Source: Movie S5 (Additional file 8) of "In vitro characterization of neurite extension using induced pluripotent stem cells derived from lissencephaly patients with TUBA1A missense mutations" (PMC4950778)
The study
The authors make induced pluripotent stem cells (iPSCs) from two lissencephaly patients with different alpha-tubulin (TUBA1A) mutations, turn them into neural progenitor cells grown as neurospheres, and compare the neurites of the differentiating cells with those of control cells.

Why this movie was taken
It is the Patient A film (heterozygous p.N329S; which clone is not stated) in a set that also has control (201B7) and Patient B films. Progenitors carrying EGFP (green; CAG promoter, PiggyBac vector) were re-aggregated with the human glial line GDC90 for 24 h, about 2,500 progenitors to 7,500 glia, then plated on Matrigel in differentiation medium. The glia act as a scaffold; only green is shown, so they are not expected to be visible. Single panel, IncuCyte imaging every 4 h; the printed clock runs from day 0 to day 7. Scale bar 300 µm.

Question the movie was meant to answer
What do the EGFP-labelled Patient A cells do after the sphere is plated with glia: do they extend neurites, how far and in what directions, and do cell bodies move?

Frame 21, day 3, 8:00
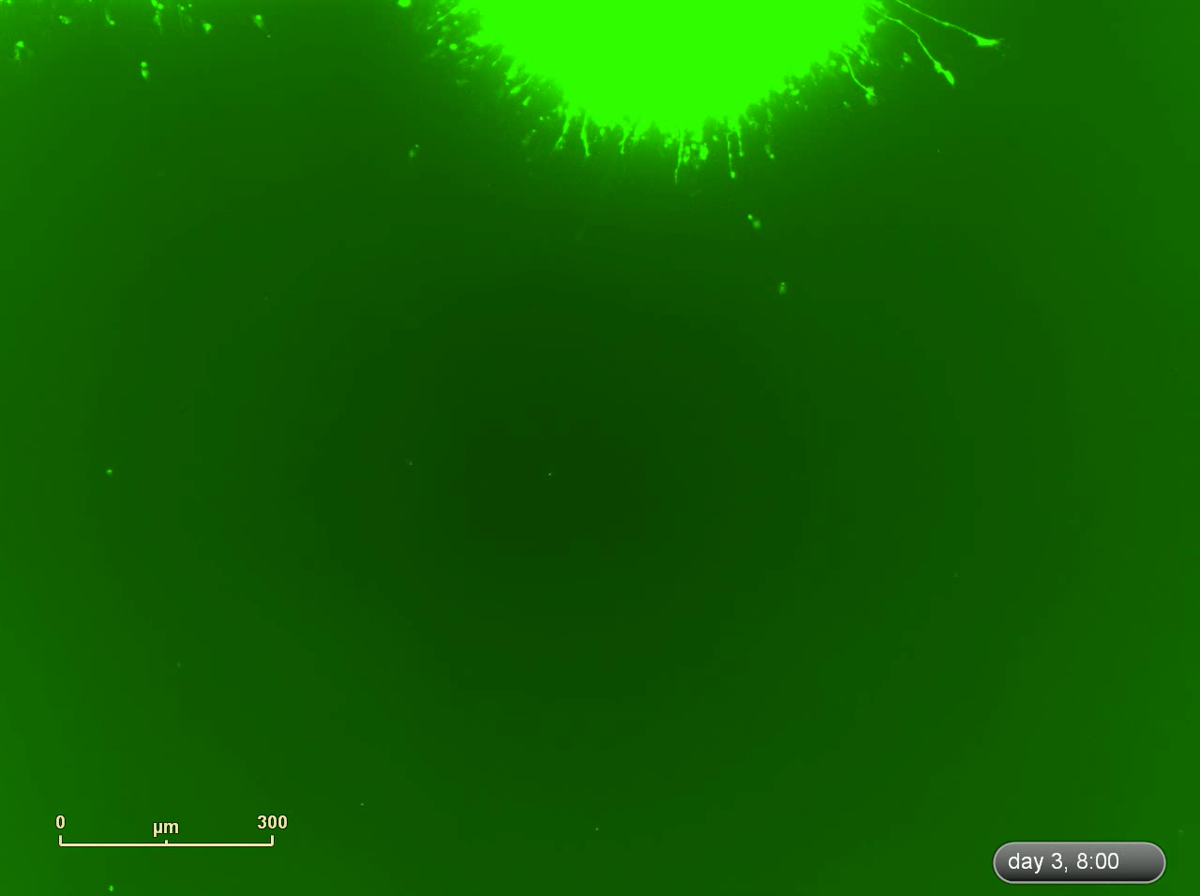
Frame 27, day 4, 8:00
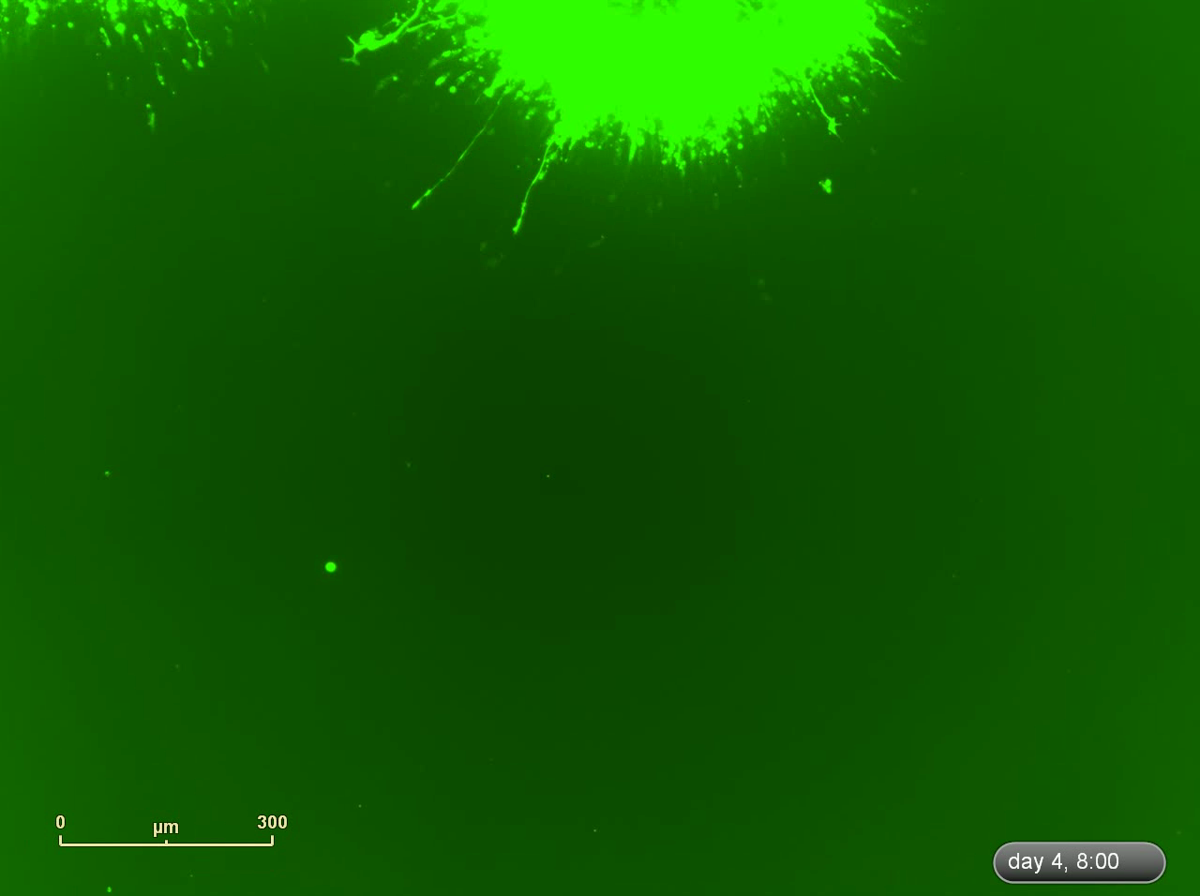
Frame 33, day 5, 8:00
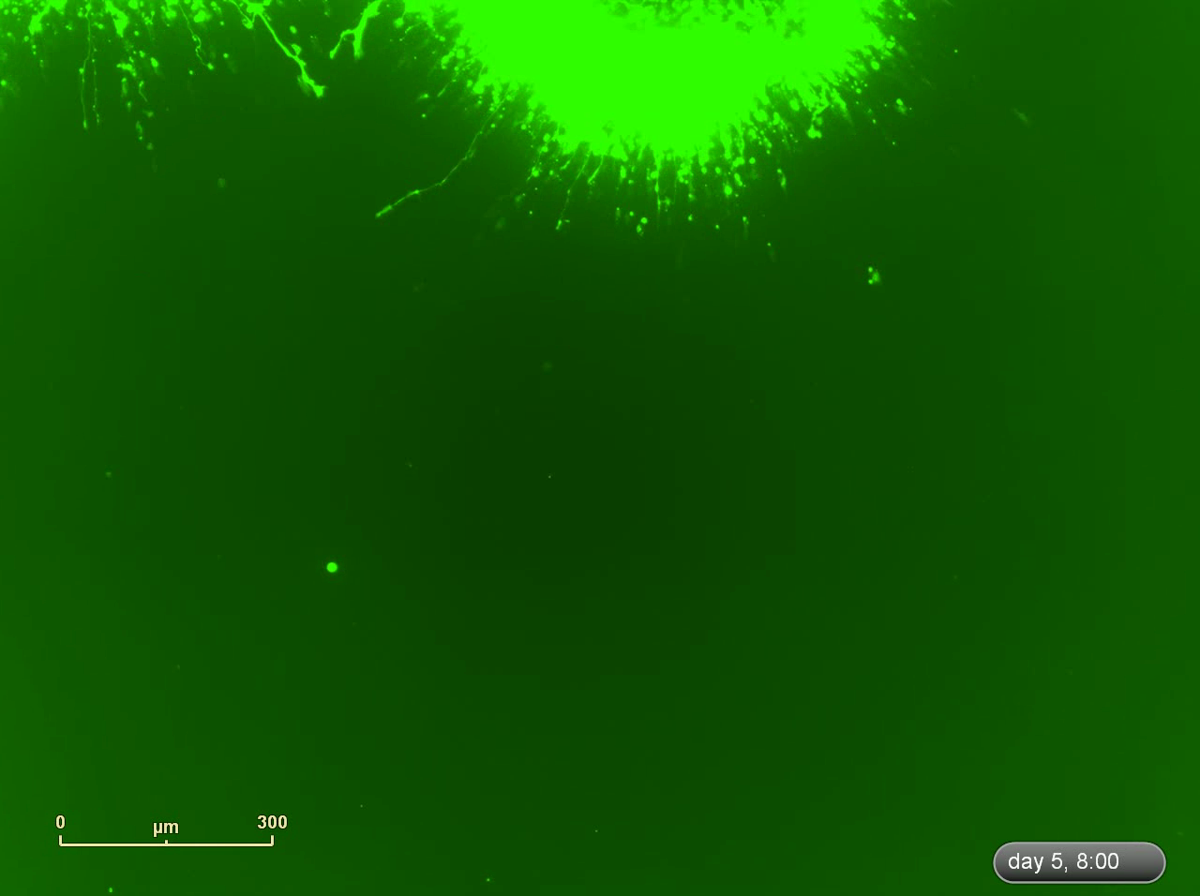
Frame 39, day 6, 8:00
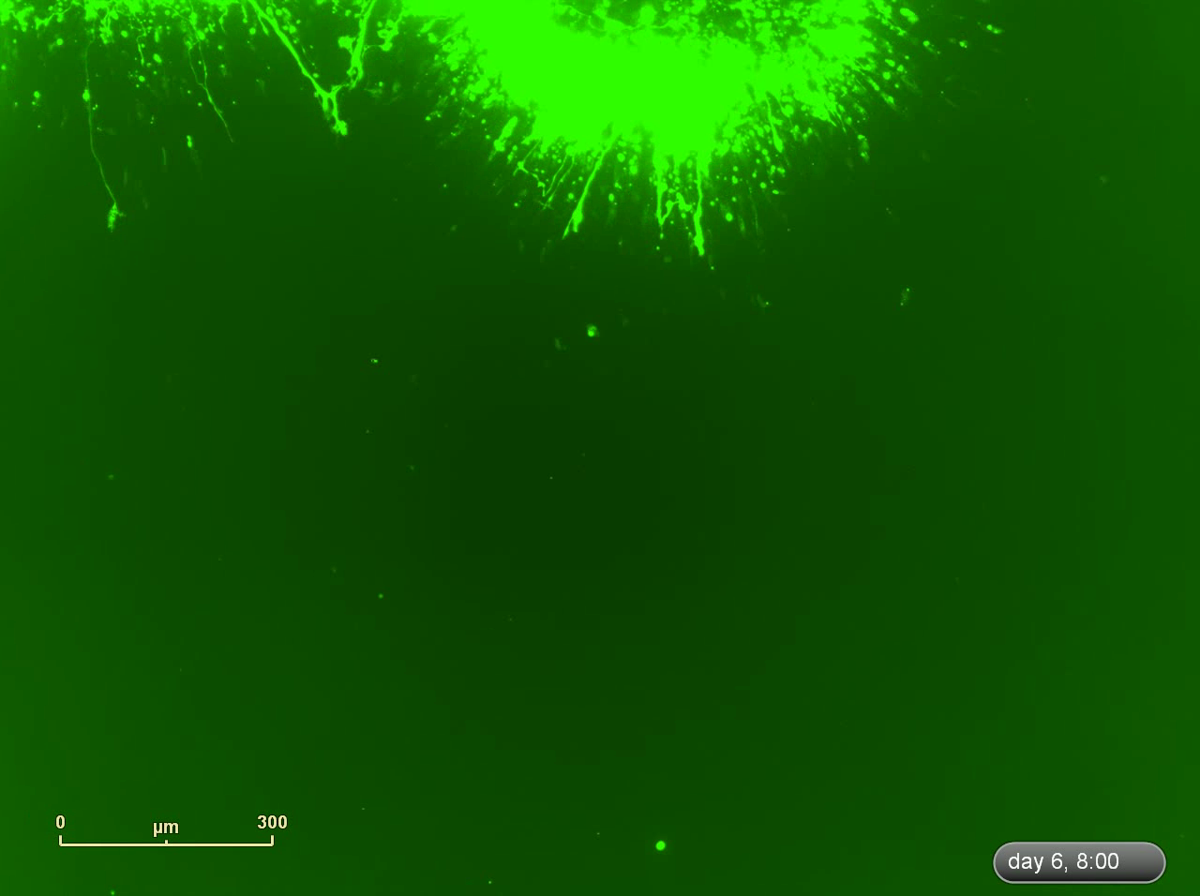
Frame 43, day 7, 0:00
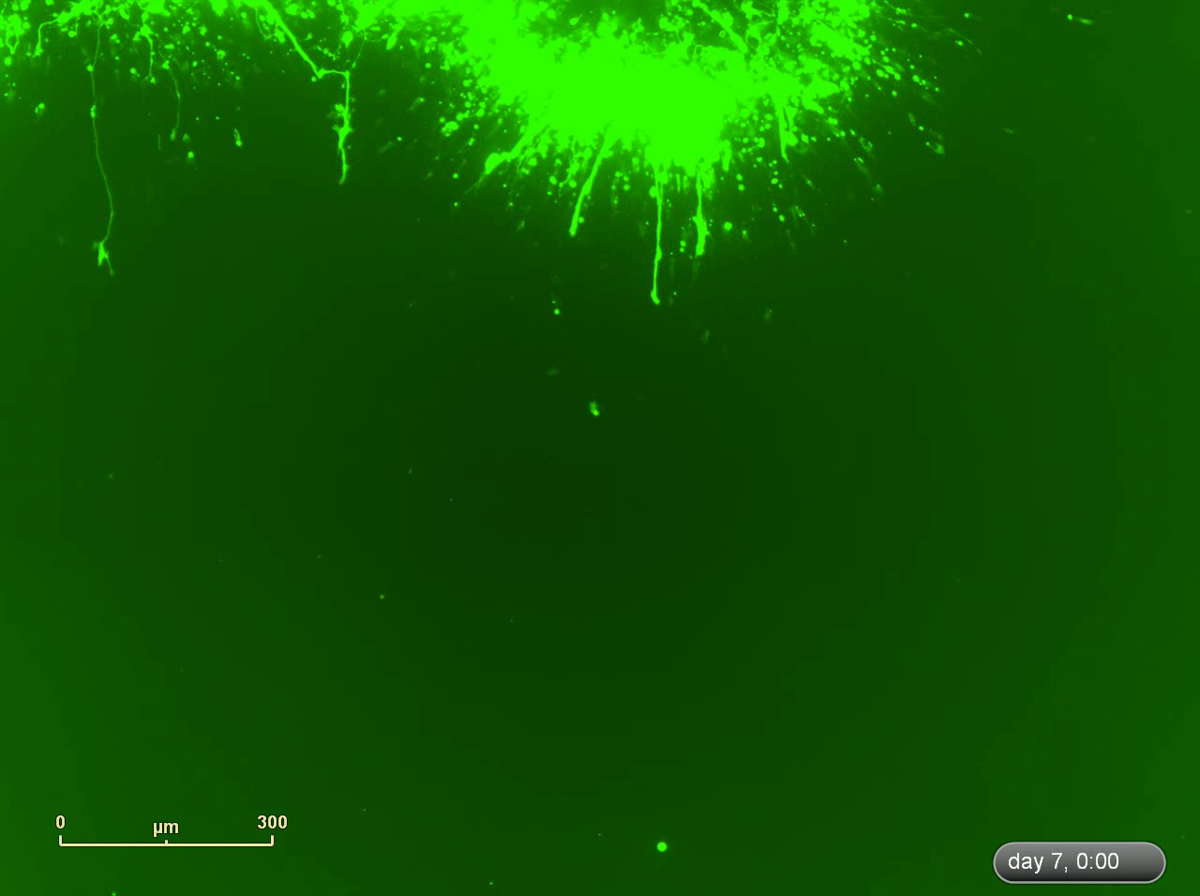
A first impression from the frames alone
Two thick processes from separate masses converge, touch, part and rejoin, ending as a sharp bend with a thin beaded bridge. Frames: a thick branched process stands on the sphere's flank from about frame 25, and a second grows toward it from the neighbouring mass by frames 29-33. Earlier tracking found contact at day 5, 16:00, separation on day 6, renewed contact, another separation at day 6, 12:00 and firm contact from 16:00. By frame 43 the neighbour's process turns at the contact and runs on. Established: axon shafts can zipper and unzipper when adhesion competes with tension. Inference: the bend, the continuing free tip and the repeated breakage suggest a force balance, not fusion or simple crossing. This reversible contact between bundle-like processes of patient cells is not covered by the background.

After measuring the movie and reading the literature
Two nerve-cell strands touch, part, and finally join
In one film of nerve cells grown from a lissencephaly patient, one pair of thick strands from neighbouring clumps appears to touch and part twice within a day, then join and be drawn into a sharp bend; a similar join is seen in the healthy-control film, so it is probably ordinary bundling behaviour.

What cannot be tested comes first: this film has no glial label, no depth and no force measurement, and takes one frame every 4 hours. The cause of what follows is therefore untested, and all of it rests on one pair of strands in one film.

The event itself is there. A thick strand stands on the flank of the Patient A sphere by frame 23, and a second grows in from the neighbouring mass at frames 29-30. I scored contact as the brightness above background at which both shafts stay one object. It is 3-4 when they are apart (frames 31-34), 61 at day 5, 16:00, then 25, 5 and 9. It returns to 58 at day 6, 8:00, drops to 8 at 12:00, jumps to 123 and 95, and ends at 23 when a thin beaded thread remains. Contact was made three times and lost twice. Frame 38 (9) is marginal, but the count does not depend on it. Specks move only a few pixels, and the repeated last frame was left out.

The proposed force balance is only partly supported. Early contacts are made by splayed tips or side branches, not shafts peeling apart. The bend does not follow contact: it is 28 degrees before first touching and 52 degrees when parted at frame 40. The last 8 hours fit pulling better. The bend sharpens from 62 to 76 degrees and shifts about 44 µm toward the masses, the tip hardly moves, and the right strand thins to a thread. Inference: the strands adhered and the join was drawn along as one withdrew, or they zipped together. Against this, a dim tail seems to pass the left strand in frame 42, as a crossing would, and most arm-length gain is uncertain because my start points differed.

The behaviour is not shown to be peculiar to the mutation. In control film S4, by eye, a strand bridges to a neighbouring mass, forms a Y by frame 28, and one arm fades by frame 31. In Patient B's film a long process kinks where it meets bundles. The full touch-part-rejoin cycle was not measured in any other film.

The source paper uses this film for shortened neurites; the text read and Fig. 4 do not describe the meeting strands. The nearest work opened is axon zippering in mouse olfactory explants (PMC5478281), which already shows joining, parting and pulling. What is left as new is one example in human strands on glia.

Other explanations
1. Shaft zippering and unzippering under a tension-adhesion balance throughout (0.15). For: the corner moving up in frames 41-43 resembles closing a Y, and PMC5478281 shows the process. Against: the two partings are at tips or side branches with no paired segment seen unpeeling; the bend does not track contact; and with arm directions read by eye from a check, a free corner at frame 43 would need about 1.0 bridge : 0.9 free limb : 0.45 left arm, so the thinnest arm would carry the most.
2. Crossing at different heights, or tips apart in depth (0.12). For: single-plane widefield, and the dim tail beyond the left strand at frame 42. Against: the corner shifts and at frame 43 the thread ends at it.
3. Unlabelled glia move or guide both strands and make the contacts and bends (0.12 as the main cause). For: neurites lie on tdTomato glia in Fig. 4d,e. Not testable here.
4. A mutation-specific effect (0.04). Against: similar join in the control film; 1 patient pair only.
5. Drift, focus or repeated-frame artefact (0.02). Against: specks nearly still, contact measure returns to near baseline.

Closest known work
Nearest, opened by passages: PMC5478281, mouse olfactory explants. Same: axons and small bundles join, part and coarsen through competing adhesion and tension; lateral protrusions attach to nearby shafts and pull; an explant drags a bundle. Different: mouse, no added glia, faster imaging, force measured. Left as new: only the setting (two human progenitor masses on glia, thick strands) and one example.
PMC8807549 (opened by passages): reduced Tuba1a gives shorter neurites and altered growth cones; nothing on reversible strand contact in the passages read.
PMC4699001 (not opened; abstract opening): same olfactory zippering.
PMC4379946, PMC11006899 (not opened): spheroids or organoids connected by axon bundles.

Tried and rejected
First connectivity run returned nothing; repeated on cropped frames. Bend rising only during contact: rejected. Drift and repeated frames as causes: rejected. Path lengthening as evidence of stretch: withdrawn in large part, because the start points differed. Contact measure was not run on S4 or S6, so those comparisons stay by eye. Literature searches returned no report of this event in TUBA1A patient cells. Strand width and fibre count were not measured.

